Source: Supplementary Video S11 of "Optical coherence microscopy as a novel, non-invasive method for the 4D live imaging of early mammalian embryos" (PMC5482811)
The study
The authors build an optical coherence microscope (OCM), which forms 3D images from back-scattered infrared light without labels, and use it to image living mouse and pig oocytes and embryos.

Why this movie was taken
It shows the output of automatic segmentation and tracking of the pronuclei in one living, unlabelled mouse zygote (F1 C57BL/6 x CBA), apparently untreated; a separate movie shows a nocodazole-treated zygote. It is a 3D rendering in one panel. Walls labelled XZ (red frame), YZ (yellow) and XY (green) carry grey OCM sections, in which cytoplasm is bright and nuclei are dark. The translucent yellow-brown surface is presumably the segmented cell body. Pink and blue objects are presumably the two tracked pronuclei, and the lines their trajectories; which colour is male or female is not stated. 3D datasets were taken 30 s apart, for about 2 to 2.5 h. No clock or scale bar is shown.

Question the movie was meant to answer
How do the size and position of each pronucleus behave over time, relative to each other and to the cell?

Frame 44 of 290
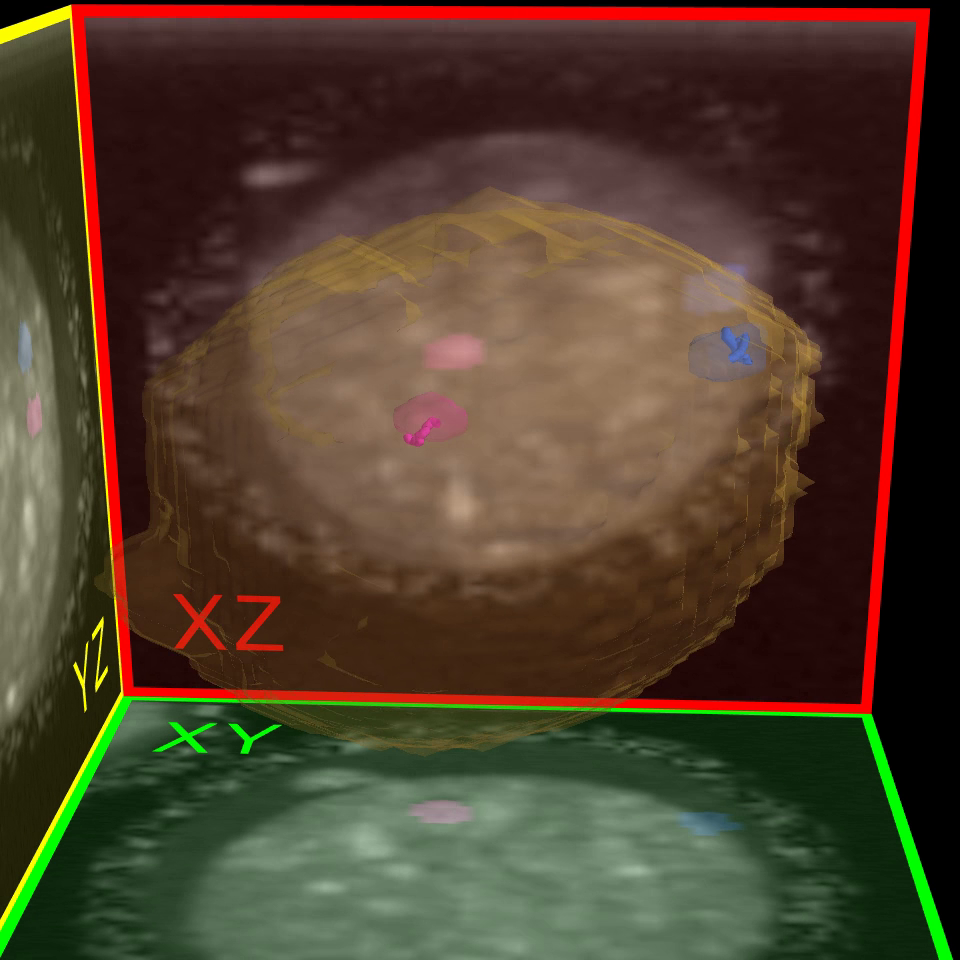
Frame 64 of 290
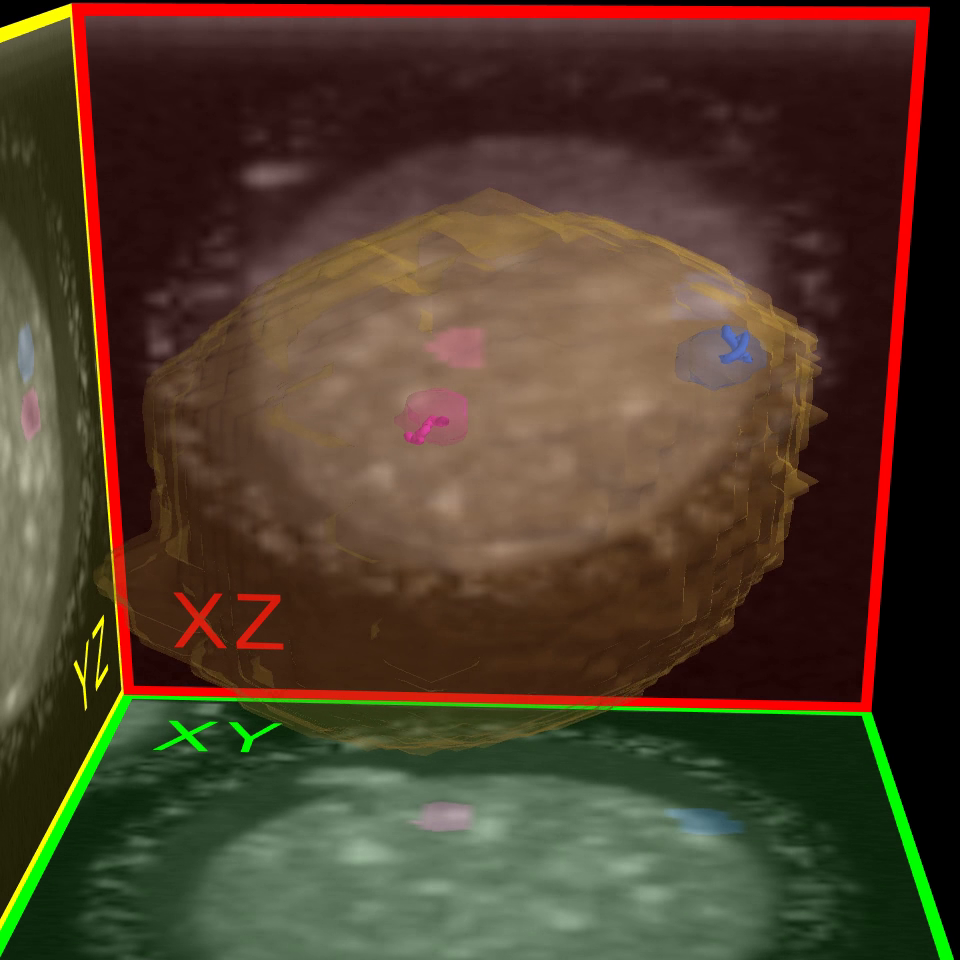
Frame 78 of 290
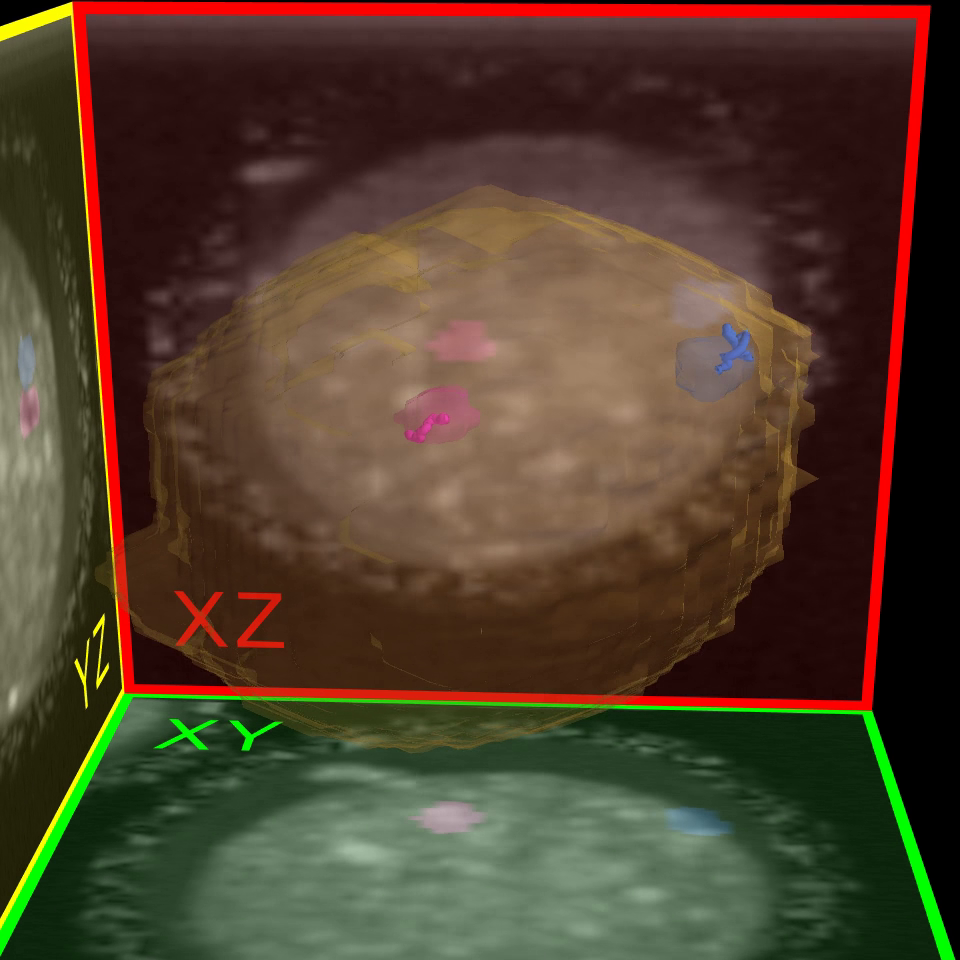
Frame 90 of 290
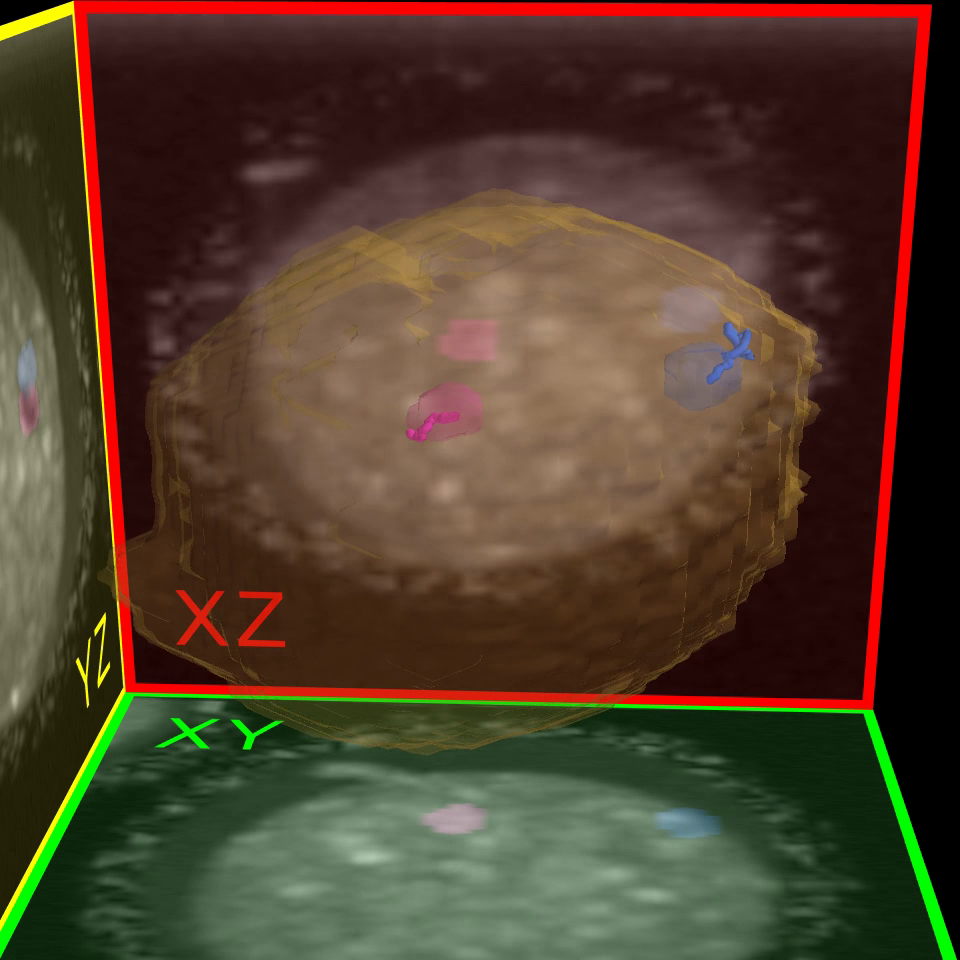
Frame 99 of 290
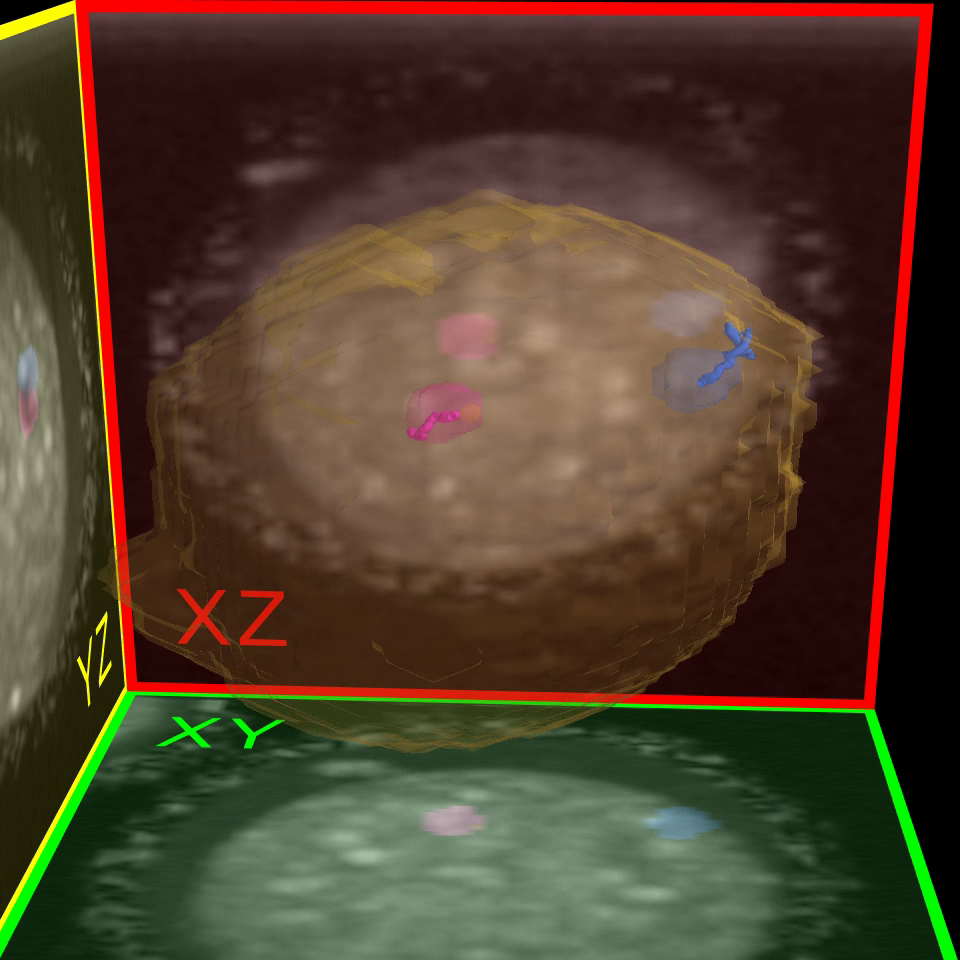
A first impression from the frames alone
The male pronucleus seems to swell several times faster once it leaves the cortex. Companion-section diameters in the notes are about 10 µm at frame 44, 10.7 µm at frame 118, 12.5 µm at frame 172 and 15.4 µm at the end. For a sphere, that is roughly 120 µm³ gained in the 37 min near the cortex and about 1,270 µm³ in the 86 min after enclosure, about a fourfold rise in volume rate. The two pronuclei are nearly equal in size when the male becomes enclosed (10.7 and 10.4 µm), and the male outgrows the female only afterwards. In this movie the tracked male body also enlarges steadily from frame 172 onward. Inference: the cone region scatters weakly and is probably poor in organelles, so limited membrane or import substrate there could hold back swelling, and entry into rich cytoplasm could release it. A developmental clock could also do this. My notes stressed that growth does not need travel, but they did not ask whether the surroundings set its rate.

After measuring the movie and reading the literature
Sperm nucleus pauses, then swells while leaving the edge
In one fertilised mouse egg (1 of 1 that could be tested) the sperm-derived nucleus grew more slowly while at the egg's edge, but it sped up around the time it began to move inward, not when fully surrounded, and no measurement here shows that its surroundings were the cause.

What could not be tested comes first. The claim needs several zygotes whose sperm nuclei leave the edge at different times, and images of membrane supply or import. These movies offer one such zygote (1 of 1) and one nocodazole-treated zygote whose male nucleus is already inside.

The sperm nucleus forms in a bulge at the egg's edge and is then drawn in. The first reader proposed that it swells several times faster once inside. Part of this holds. The paper's Fig 5b plots the volumes; I aligned it to the movie by shared glitches. The male gains 6.6 µm³/min in frames 44-118 and 10.5 afterwards. My outlines in the one plane with two usable edges give 2.0- to 2.4-fold. Adding a plane with poor early edges raises this to 4.5-fold or more, which favours the reader but is unreliable.

A sharper change does exist, but near frame 90. Fig 5b shows 2.6 then 10.6 µm³/min across it. My outlines place it at frame 88 (79-105), although a full-length fit cannot locate it, and Fig 5b's best single break lies near frame 200. The nucleus has covered 10% of its inward path by frame 80 and 90% by 115. Bright cytoplasm closes around it at frame 101 in one plane and at 111-115 in the others. Growth therefore resumes around the start of retraction, not at full enclosure; closure in the first plane is not excluded. The male already exceeds the female by 19-25% at frames 97-108.

Cause is open. Against a cortical brake: the female stalls too, for longer, outside any cone; and the authors' software brightens near-surface voxels, which could shrink a cortical male. The pause involves size changes below the 1.9 µm resolution. For it: the nocodazole male shows no clear early slow phase, 22.5 then 18.9 µm³/min by one ruler and 15.9 then 18.3 by another. That is one treated cell against one control, and the authors note different starting positions.

The best description, about 70%, is formation, pause, then renewed growth beginning around retraction. A cortical brake gets about 12%. The curve is in the source paper, which calls it gradual and does not relate it to position. The nearest other paper I opened, Scheffler et al. 2021, reports cone flattening, detachment and growth during migration; I read passages only and did not see its growth plots. What is left as new is a timing alignment in one cell.

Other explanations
1. Cortical surroundings hold back swelling (about 12%; 1 treated vs 1 control cell). For: the nocodazole male, already inside, has no early slow phase, at 22.5 then 18.9 µm³/min by half-maximum (late/early 0.80-0.92 for any assumed onset, frames 0-20) and 15.9 then 18.3 by gradient (late/early 1.15); at age 30 min it is larger (12.1 vs 9.6-9.9 µm half-maximum; 11.7 vs 10.4 gradient). Regrowth overlaps inward motion and YZ ring closure. Against: no step at full enclosure; the female, not in a cone, also stalls (10.3 µm at frame 60, 10.8 at 172); drug and starting position are confounded. The nocodazole short-window rates are noisy (7-28 µm³/min), so a brief pause there could be missed.

2. Segmentation or optical bias at the cortex (about 10% as sole cause; about 50% as contributor). For: near-surface voxels were brightened to be less likely called pronucleus, and the membrane beside a cortical male may not be rendered; male outlines vanish around frame 26; both nuclei shrink within about frames 78-100 and near 30 min in Fig 5b. Against: gradient edges in YZ also pause.

3. A cell-wide developmental clock (about 30% as reason for the pause; overlaps the description above). For: both nuclei rise together to about 400 µm³ and stall together. Against: the female stalls far longer, and no clear stall is seen in the nocodazole male.

4. Cone flattening or inward transport itself triggers regrowth (about 12%). For: overlapping timing. Against: order not resolvable in one cell; the nocodazole male swells without such travel.

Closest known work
PMC5482811 (source; opened): same cell, same volume curve. Left as new: only the alignment of that curve with inward motion and enclosure, in 1 cell.
PMC7864974 (Scheffler 2021; opened, passages only), the nearest independent paper: the male forms in the fertilization cone, is moved in by cone flattening and then detaches; male grows from about 10 to 24 µm and female from about 7 to 21 µm during migration (its Supplementary Fig 1j,k, not seen by me, may already show the growth curves). Differs: no statement in the passages read that growth rate changes at detachment.
PMC6101414 (opened, passages only): nucleolus precursor body volume, not pronuclear growth rate.
PMC7072840 (not opened; title and abstract opening only): review of pronuclear positioning.
Nine searches found no paper on a cortical brake on male pronuclear swelling; they cover openly licensed titles and abstracts only.

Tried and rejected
S11 silhouette areas as volumes: corrupted by trajectory line, nucleoli and wall projection; used only for time alignment. XY and XZ outlines of the cortical male: opposing edges missing against dark space; not trusted before about frame 108, though they give larger contrasts. First marker tracking had gaps; repeated successfully. Automatic depth from the cell edge is zero in the cone. Female stall in the nocodazole cell: attempted in the male-tracked YZ slice, values jump between 8 and 12 µm, unusable. Frame differencing: no duplicate frame and no large jump.

